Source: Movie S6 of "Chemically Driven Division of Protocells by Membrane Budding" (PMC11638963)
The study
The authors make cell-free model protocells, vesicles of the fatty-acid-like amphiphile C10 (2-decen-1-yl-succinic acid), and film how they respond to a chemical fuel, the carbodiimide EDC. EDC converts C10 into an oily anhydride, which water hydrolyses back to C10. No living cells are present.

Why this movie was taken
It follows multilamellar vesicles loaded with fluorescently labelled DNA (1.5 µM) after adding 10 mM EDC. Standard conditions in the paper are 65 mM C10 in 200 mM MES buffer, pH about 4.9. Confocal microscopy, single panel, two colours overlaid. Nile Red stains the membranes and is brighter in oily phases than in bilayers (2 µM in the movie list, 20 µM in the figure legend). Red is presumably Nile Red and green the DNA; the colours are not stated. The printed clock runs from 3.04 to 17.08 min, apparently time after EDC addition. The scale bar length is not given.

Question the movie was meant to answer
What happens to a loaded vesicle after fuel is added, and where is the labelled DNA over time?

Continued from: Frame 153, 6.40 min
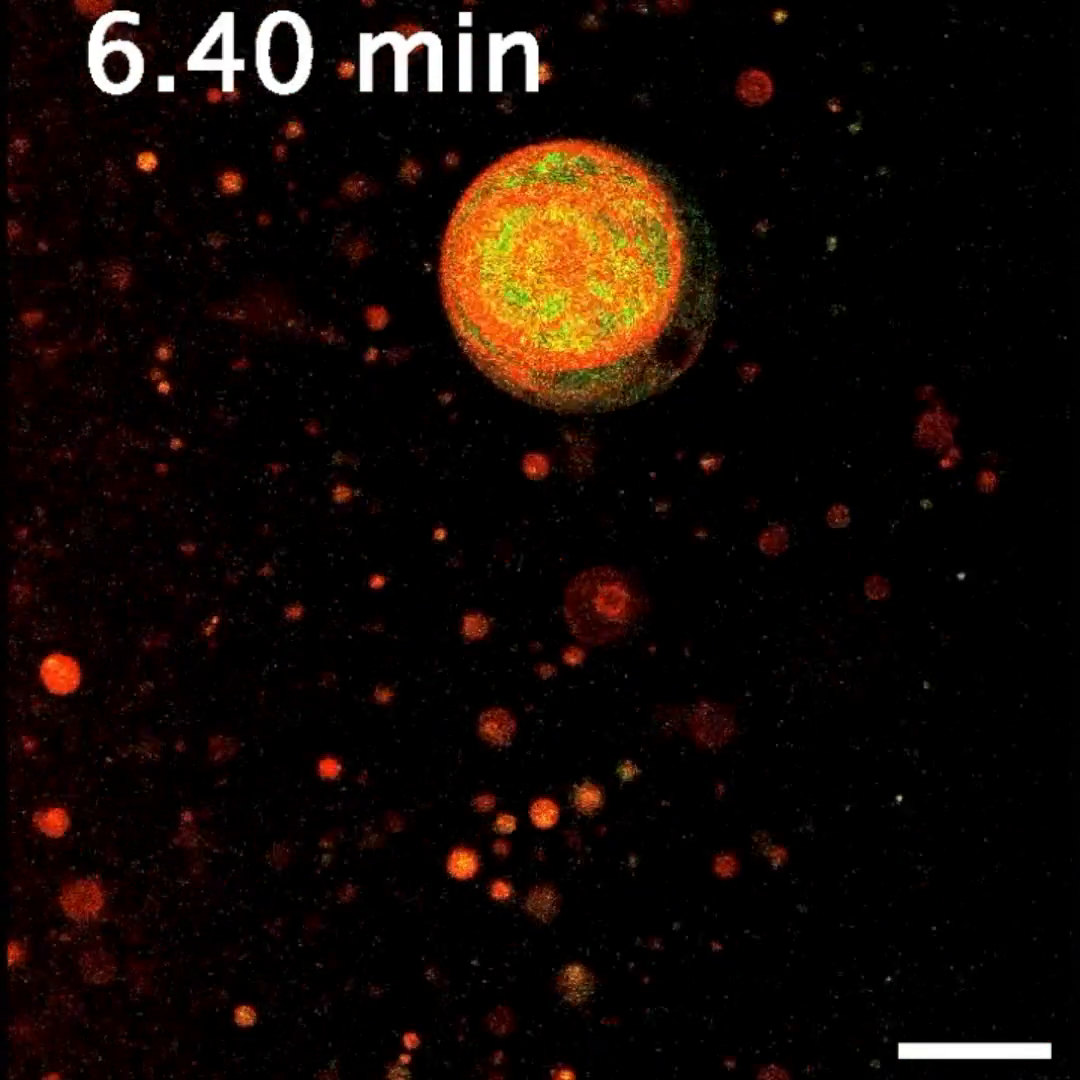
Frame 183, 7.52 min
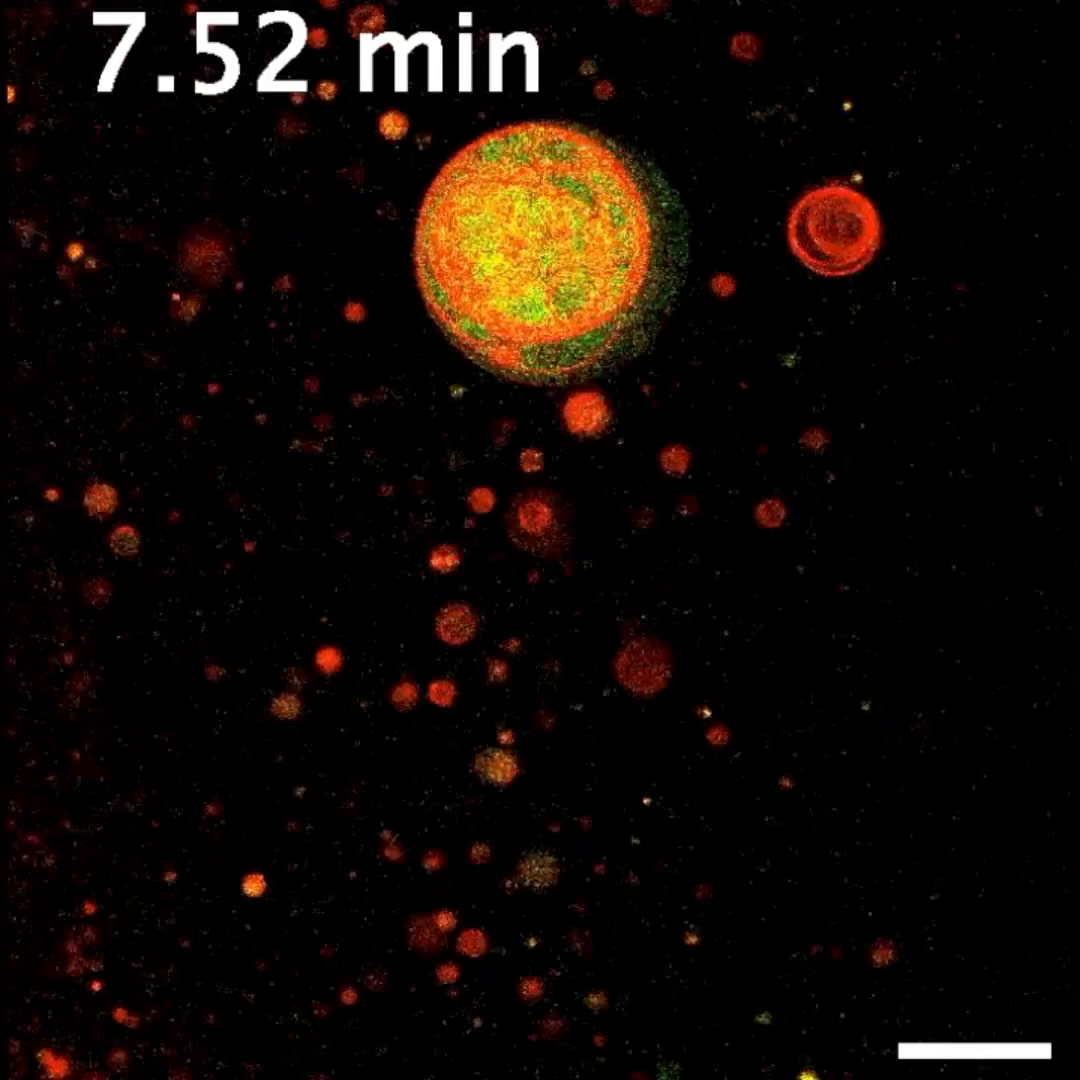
The loaded vesicle still holds its DNA at seven and a half minutes, and its internal architecture is now clearer. DNA-rich patches give way to crisp concentric layers by 6.76 min, return at 7.30, give way to rings again within seconds, then reappear by 7.52. The patches coincide with sharper small neighbours and the rings with their fading, so the confocal slice is probably moving between levels of a nested stack. A central cut would show rings, and an off-centre cut would graze the shells as patches. This back-and-forth weakens my suggestion of slow chemical rearrangement at 6.40.

The nearly empty compartment is outlined by its membrane at 6.76, then leaves view near 6.9. A dark gap then interrupts the DNA-containing crescent about 50° back along the rim, against the compartment's earlier drift, so it is more likely a second DNA-poor space than the same one sliding. The gap is present in the ring slices and absent in the patch slices, as a small compartment lying at one level would be. Bursting is not shown.

A Nile Red-rich neighbour looks nearly filled at 7.30; by 7.52 probably the same body shows nested membranes around dark, DNA-poor spaces, so it is a vesicle. Oil remains unproven.

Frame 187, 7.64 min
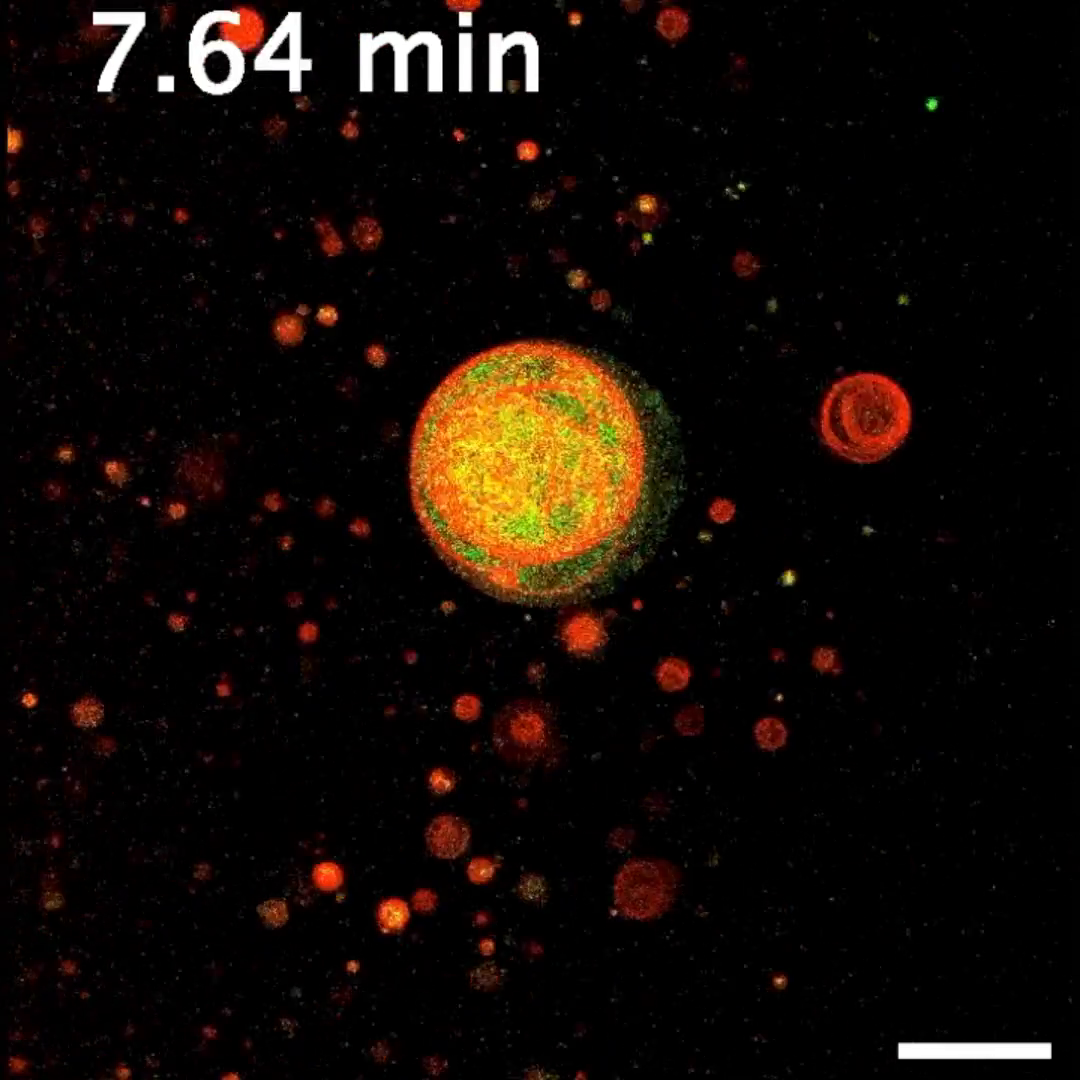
The loaded vesicle does not visibly change over these seven seconds: it keeps its size, its DNA-rich patches and its DNA-containing crescent, and no DNA spreads into the bath. The same patches hold their places between the Nile Red-stained lamellae while the vesicle is carried about three-quarters of its own diameter. Anhydride chemistry is therefore not visibly rearranging the stack at this timescale, and the DNA pockets are lasting structures.

Rolling has nearly stopped. The vesicle and most nearby bodies travel almost equally far, so shear across it is weak; bulk flow or a stage shift could carry them together. This fits the earlier view that uneven flow drove the turning. The DNA-poor nested neighbour lags, and its inner vesicle shifts within the outer membrane, probably by turning.

A tiny DNA-bright speck with little Nile Red appears far from the loaded vesicle, perhaps a drifting aggregate; nothing links it to leakage. Oil formation remains unproven.

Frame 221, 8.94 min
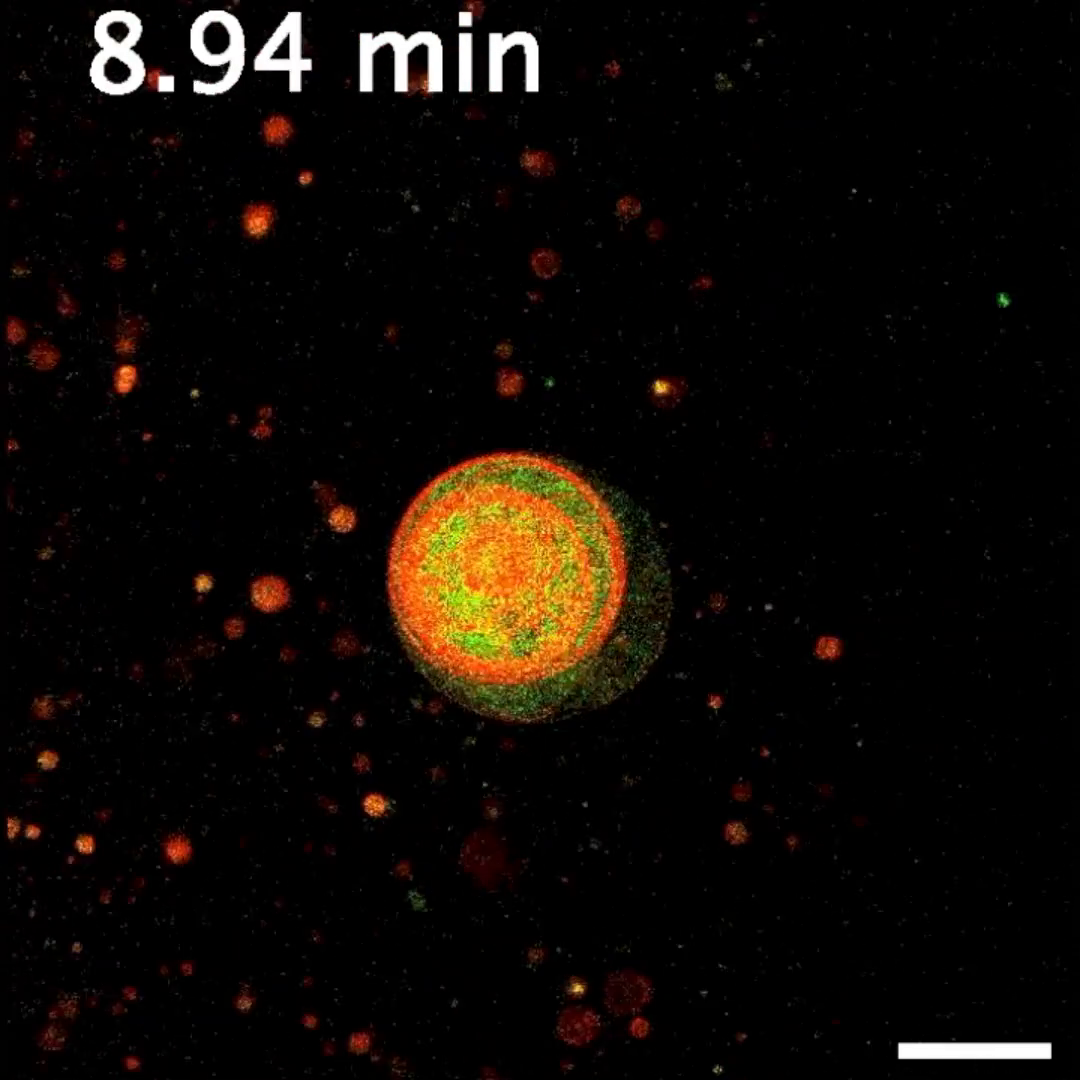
The loaded vesicle keeps its cargo to nearly nine minutes, and its DNA pockets prove durable. The same few patches hold their places between lamellae for about a minute, to 8.72 min, as the vesicle drifts with little rolling. Fuel chemistry is therefore not visibly stirring or draining them.

By 8.94 the patches give way to concentric layers around a Nile Red-rich core. A neighbour travelling beside the vesicle disappears over the same step, so a new optical slice again explains the switch better than sudden rebuilding. More gradually, a lamella at the vesicle's edge fades and the dim DNA-containing crescent opens along that side. Tilt or height could do this, though membrane loss to anhydride remains possible. The crescent still has a faint outer boundary and the bath gains no DNA signal, so rupture is not shown.

That neighbour widens, then narrows, yet stays bright and evenly filled even at its widest and sharpest. This makes it a better oil candidate than earlier bodies, but a dense vesicle could look the same.

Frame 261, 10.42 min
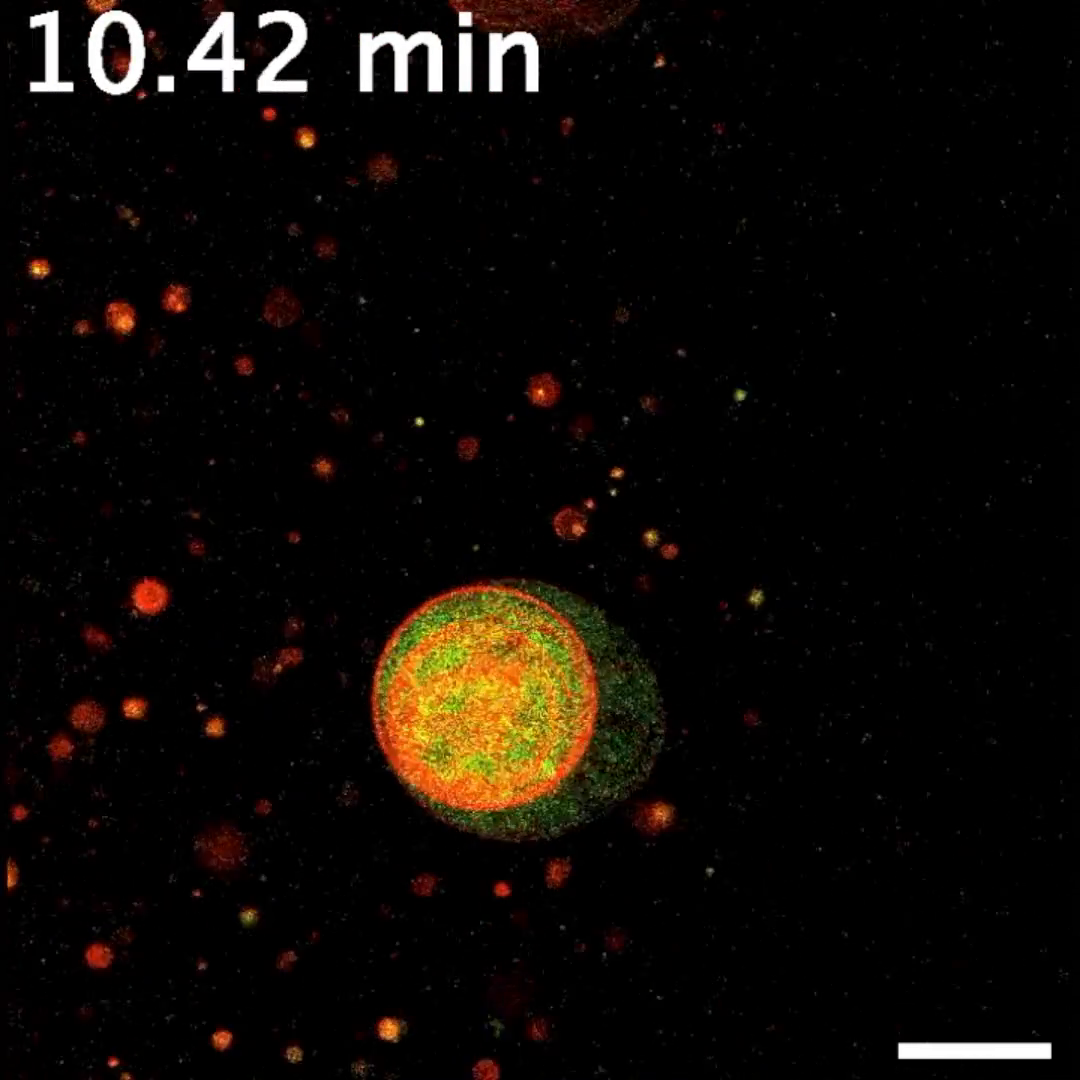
The loaded vesicle stays closed past ten minutes of fuelled chemistry, but its inner stack and outer water space now change differently. The stack's cross-section narrows by roughly 5%, mostly before 10 min, while the whole body does not narrow and the dim DNA-containing crescent opens wider. A slice moving through an off-centre stack could produce these opposite trends; so could C10 loss from the stack as anhydride forms, which I cannot exclude. The section has been narrowing slowly since about 6.4 min, which keeps real loss in play.

Near 9.8 min the stack briefly narrows by almost a fifth and recovers within seconds, while neighbours change too. That is far too fast for chemistry, so it is a passing off-centre slice. It exposes a DNA-filled zone around a smaller core, and a dim rounded body with weak DNA signal just outside.

Within the stack, rings persist to 9.22 min, then give way to grainy patches and clearer DNA pockets. The crescent keeps its faint boundary, and no DNA spreads into the bath. An evenly filled neighbour at 9.22 is probably the hollow, membrane-ringed body seen by 9.66, so it is likely a vesicle. Oil remains unproven.

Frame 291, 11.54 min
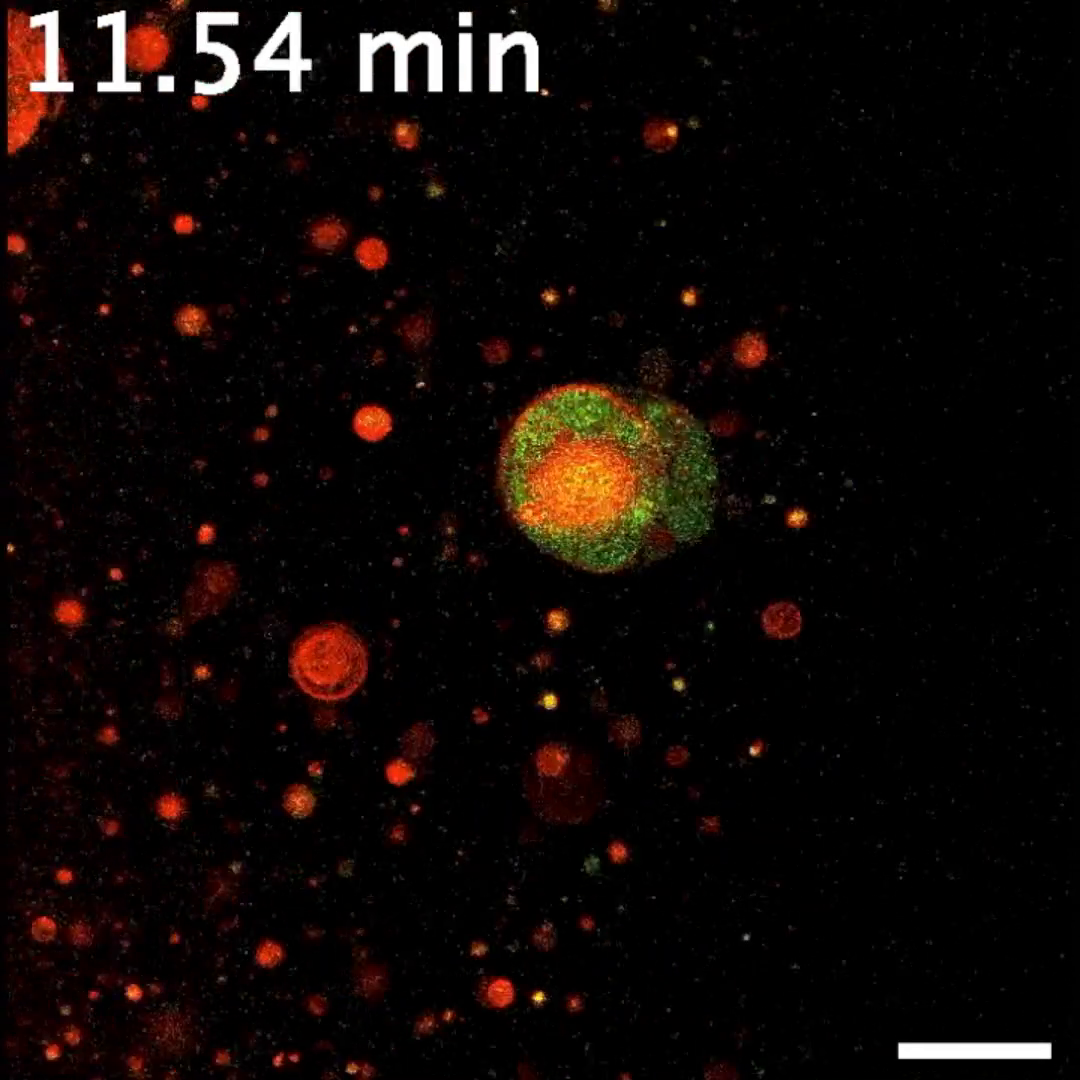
The loaded vesicle's stack narrows in section to a compact Nile Red-rich core, and DNA occupies a wide zone between that core and a thin outer membrane. Most of this is probably optical. The step between 10.56 and 10.78 min coincides with a change in many neighbours, and a similar picture came and went within seconds near 9.8. Afterwards the core narrows by roughly a quarter and the whole body by nearly a fifth, while a nested neighbour keeps its size and visible membranes. The vesicle may therefore be tilting or moving vertically by itself. Lamellae lost to anhydride, opening DNA-filled water space, remain possible, but one off-centre slice cannot show it.

The core's DNA-rich centre gives way to stronger Nile Red by 11.18, yet it stays grainy and partly DNA-labelled, so it isn't clearly oil. The crescent now looks like a separate DNA-containing lobe with uneven edges. A dim rounded body carrying both labels stays just outside the vesicle from about 10.7 while other neighbours come and go. It resembles the one glimpsed near 9.8 and could be a shed vesicle or a travelling companion. No DNA cloud spreads into the bath. A small neighbour stays evenly bright for about 45 seconds beside that nested vesicle, a stronger oil candidate.

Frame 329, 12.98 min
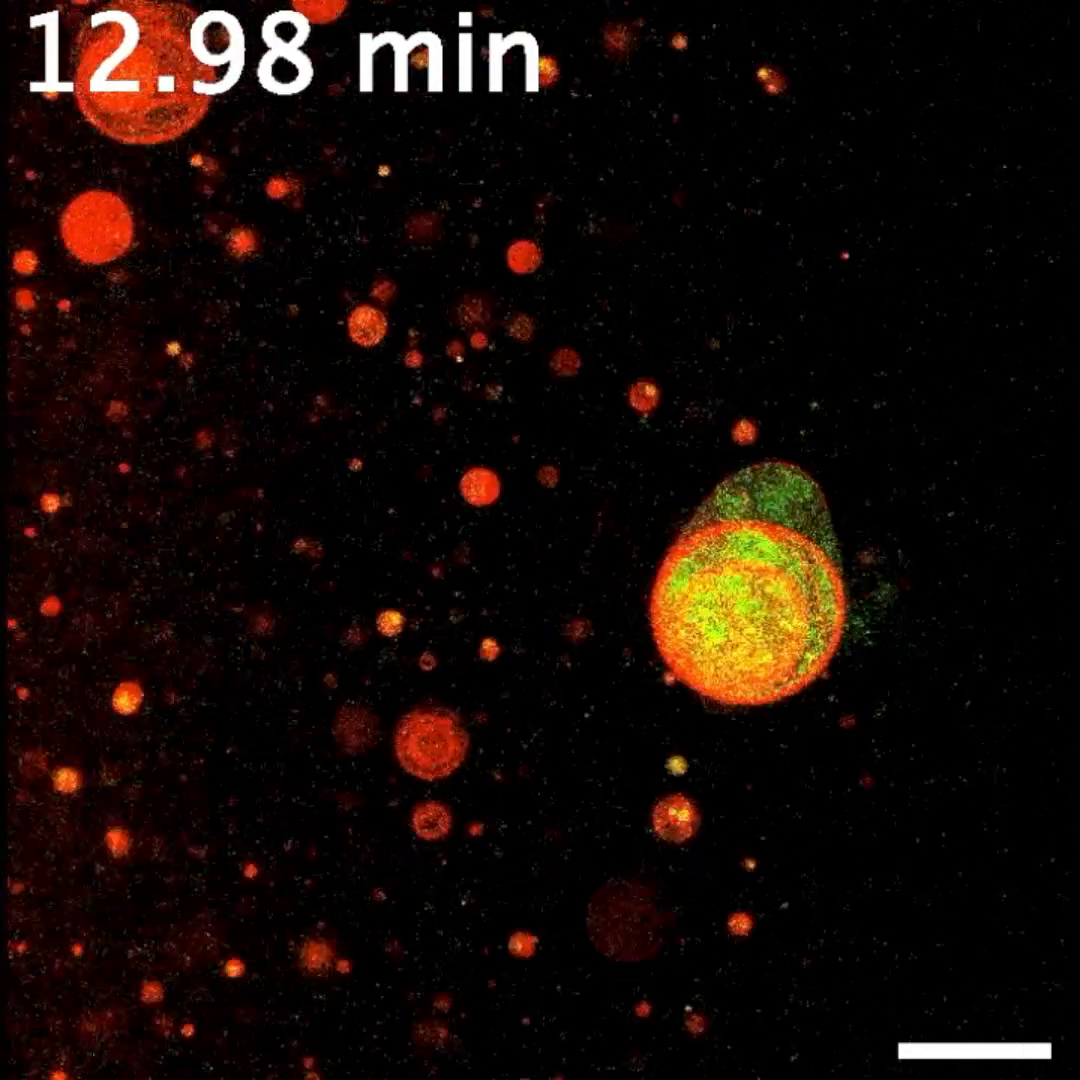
The vesicle now has DNA-loaded bodies outside its stack, the first sign of division. At 12.30 min three rounded, DNA-carrying bodies lie beyond the stack's rim with dark gaps between them and no visible membrane around them all. Until 10.56, wide slices of the stack showed one smooth, membrane-bound crescent there, so the outer space has probably been remodelled or opened. At about 12.8–12.9 a round, DNA-rich vesicle, roughly a quarter as wide as the stack at its broadest, sits outside both stack and lobe. A bulge of the lobe occupied that place seconds before, which favours a released compartment over a passing body. The bodies may still join the parent at another height.

The stack itself is not dissolving. It dwindles from the section by 12.08, is broad again by 12.30, nearly vanishes near 12.7 and returns by 12.98. Rebuilding that fast is implausible, and neighbours change with each switch, so the slice is moving in height. These cuts suggest a dense stack joined to a thin-walled, DNA-rich lobe at a different level. The lobe now projects on a new side, so the body has probably turned.

Two dim bodies with weak DNA signal ride nearby, and may be earlier daughters. DNA shows no wider spread. A large, evenly filled Nile Red-rich neighbour beside a visibly nested vesicle is the strongest oil candidate yet.

